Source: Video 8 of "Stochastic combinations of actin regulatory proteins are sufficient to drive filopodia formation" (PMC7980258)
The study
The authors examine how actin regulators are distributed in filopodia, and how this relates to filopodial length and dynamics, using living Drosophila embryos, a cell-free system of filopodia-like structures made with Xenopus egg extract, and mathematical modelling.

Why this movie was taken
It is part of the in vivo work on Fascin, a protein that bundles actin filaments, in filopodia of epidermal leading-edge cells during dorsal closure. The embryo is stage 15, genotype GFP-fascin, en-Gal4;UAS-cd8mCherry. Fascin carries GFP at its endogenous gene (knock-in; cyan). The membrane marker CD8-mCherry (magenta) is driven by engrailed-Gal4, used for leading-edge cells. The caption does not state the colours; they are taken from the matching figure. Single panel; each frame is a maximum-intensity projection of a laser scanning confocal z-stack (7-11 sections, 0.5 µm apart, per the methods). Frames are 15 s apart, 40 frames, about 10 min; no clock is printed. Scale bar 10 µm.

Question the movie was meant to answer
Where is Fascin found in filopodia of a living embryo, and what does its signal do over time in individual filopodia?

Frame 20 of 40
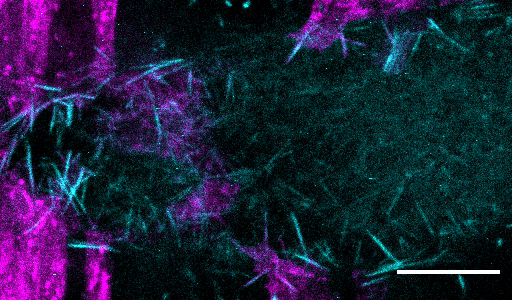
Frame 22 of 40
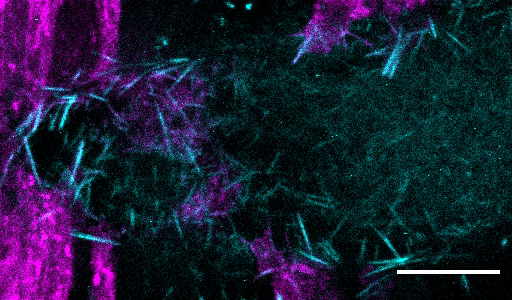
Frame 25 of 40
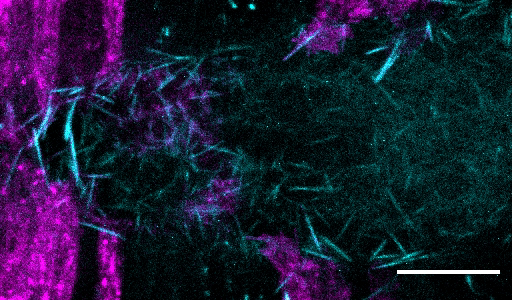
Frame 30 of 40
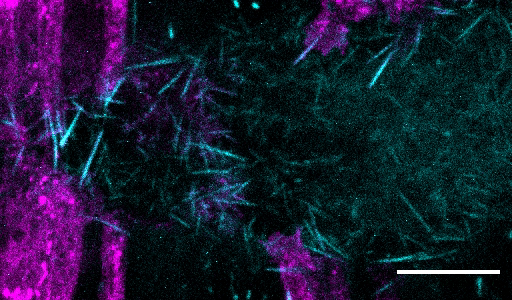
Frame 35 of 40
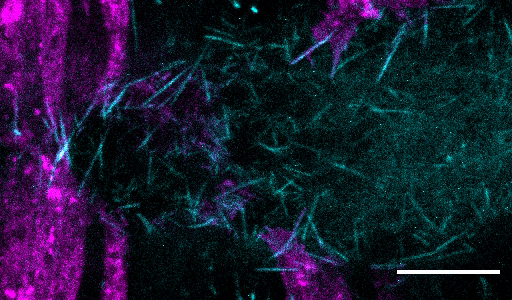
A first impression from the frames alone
A filopodium swings toward its partner, then swings back past its starting angle after the span breaks and stops. In frames: the filopodium leans about 15 degrees one way at frame 22, passes upright at frames 23-24, leans about 12-15 degrees the other way while aligned with the upper bundle at frames 25-26, then reverses and settles near 20-25 degrees on its original side by frames 30-32 (estimates by eye). It stays straight with little length change during the return. The notes report the pivot but not that it is an out-and-back excursion with a plateau. Inference: the return toward the starting side is what a root with a preferred angle would do after being pulled aside by a real adhesion, so the angle trace may distinguish tethering from projection overlap. Random pivoting, or rotation of the root by the advancing sheet, could do the same.

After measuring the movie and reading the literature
A filopodium's swing and return: recoil not shown
In one fly embryo, one finger-like cell protrusion swung about 29 degrees to meet a partner, parted from it, then swung back about 37 degrees and stopped; its timing does not fit simple elastic snap-back at the moment of parting, but what drives the movement is untested.

As two epidermal sheets close over the fly embryo, Fascin-rich filopodia from each side meet in the gap. The first reader saw one lower filopodium swing to a partner, part from it and swing back past its starting angle, and proposed a root with a preferred angle, pulled aside by real adhesion.

What is seen: one filopodium (1 of 51 tracks) goes from 17 degrees right (frame 22) to 12 left (26-27) and back to 22-25 right (30-34), keeping a length of 5.3-6.0 um on the return. An automatic tracker agrees. The rods overlap in projection only in frames 25-26.

What counts against recoil: about 17 of the 29 outward degrees came before visible contact. The rod hardly turned as the join visibly broke. A relaxation beginning at that separation fits the return worst (RMSE 2.9-3.0 degrees), one with a free delay better (1.3-1.7), and steady rotation followed by a stop best (0.6), on nine points. Frame 22 is not a proven rest angle, because the rod probably leaned to it from -3 degrees shortly before; identity there is less certain.

What counts against my own reading of ordinary pivoting: the target is the most extreme track. Of 50 others only one reached a 20-degree reversal, and that one is probably an identity switch; the best filopodium without a visible partner reached 19.9. A second clear swinger, beside the target, also touched a partner. A Video 2 example I first used was a remodelling protrusion, not a pivot. The speed of single steps is not special: 11 of 50 other tracks had a step of at least 12.5 degrees. A late release through an unseen link cannot be excluded at 15-second sampling.

The upper partner changed angle by 10-14 degrees only in frames 25-26 and was back in the next frame. This hints at real touch, but overlap at the joint, projection and n = 1 leave it suggestive. Shared tissue drift was mostly over by frame 24.

The paper uses the movie for Fascin in shafts; the passages searched and Figs 1 and 7 contain no angle or contact analysis. Sweeping filopodia are known (PMC8960877), as is return of a pulled target on detachment in another tissue (PMC9616887). I judge it a real movement, most likely (about 60%) a large instance of known pivoting around a brief contact. Its cause is untested, and I claim nothing beyond this one filopodium.

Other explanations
1. Tether pulls the root off a preferred angle, then elastic return (about 15%). For: return to starting side, plateau, large amplitude that free tracks do not match. Against: swing starts before visible contact, no rotation as the join visibly broke, overshoot of f22, fit of release at visible separation is worst (RMSE 2.9-3.0). A late release at about f27.7 through an unseen Fascin-poor link fits moderately (1.3-1.7) and is not excluded at 15 s sampling.
2. Contact was mechanical, seen in the partner (about 35%; compatible with 1 or the main explanation). For: partner steepened 10-14 deg only in f25-26. Against: joint overlap, two parallel bundles in f22-24, no z data, n = 1.
3. Projection crossing without touch: not excluded; partner change argues modestly against.
4. Drift or sheet shear: disfavoured as sole cause; local rotation of the root cell was not measured.
5. Identity switch at f23-25 with a crossing bundle: possible for the outward leg; the return f27-34 is one isolated rod.
6. Tilt in z: length stays 54-61 px, not favoured, not tested.

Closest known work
Nearest opened: PMC8960877: filopodia of several cell types rotate and sweep about the base; free tips average 0.4 +/- 0.4 deg/s, 0.1 +/- 0.1 in 3D collagen. Same: pivoting. Differs: cultured cells, 3D tracking; the target's 13-14 deg per 15 s (about 0.9-1 deg/s, projected) is at the fast end. Left as new: only a single instance of a large pivot around contact with an opposing filopodium in dorsal closure.
PMC9616887 (opened): Xenopus filopodia pull epithelial vertices, which retract on detachment. Same: target deflects and returns. Differs: target is a junction.
PMC5339884 (opened): dorsal closure filopodia make first contacts; cites Jacinto 2000. No angle traces in passages read.
PMC6689027 (abstract only): pulling on adherent filopodia.
Jacinto 2000 and Millard & Martin 2008 not opened (search did not return the latter); they could hold closer cases.

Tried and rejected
Accelerating return as evidence against recoil: withdrawn, since constant speed from a start after f27 fits. V2 protrusion as a free control: withdrawn. Track 29 as a control: not relied on. Drift as sole cause: too small in the return. First drift run failed on a library argument, rerun. Duplicate frames: none. V1/V2 automatic reversal angles not used as a null. Saturation limited, 6-31 px.

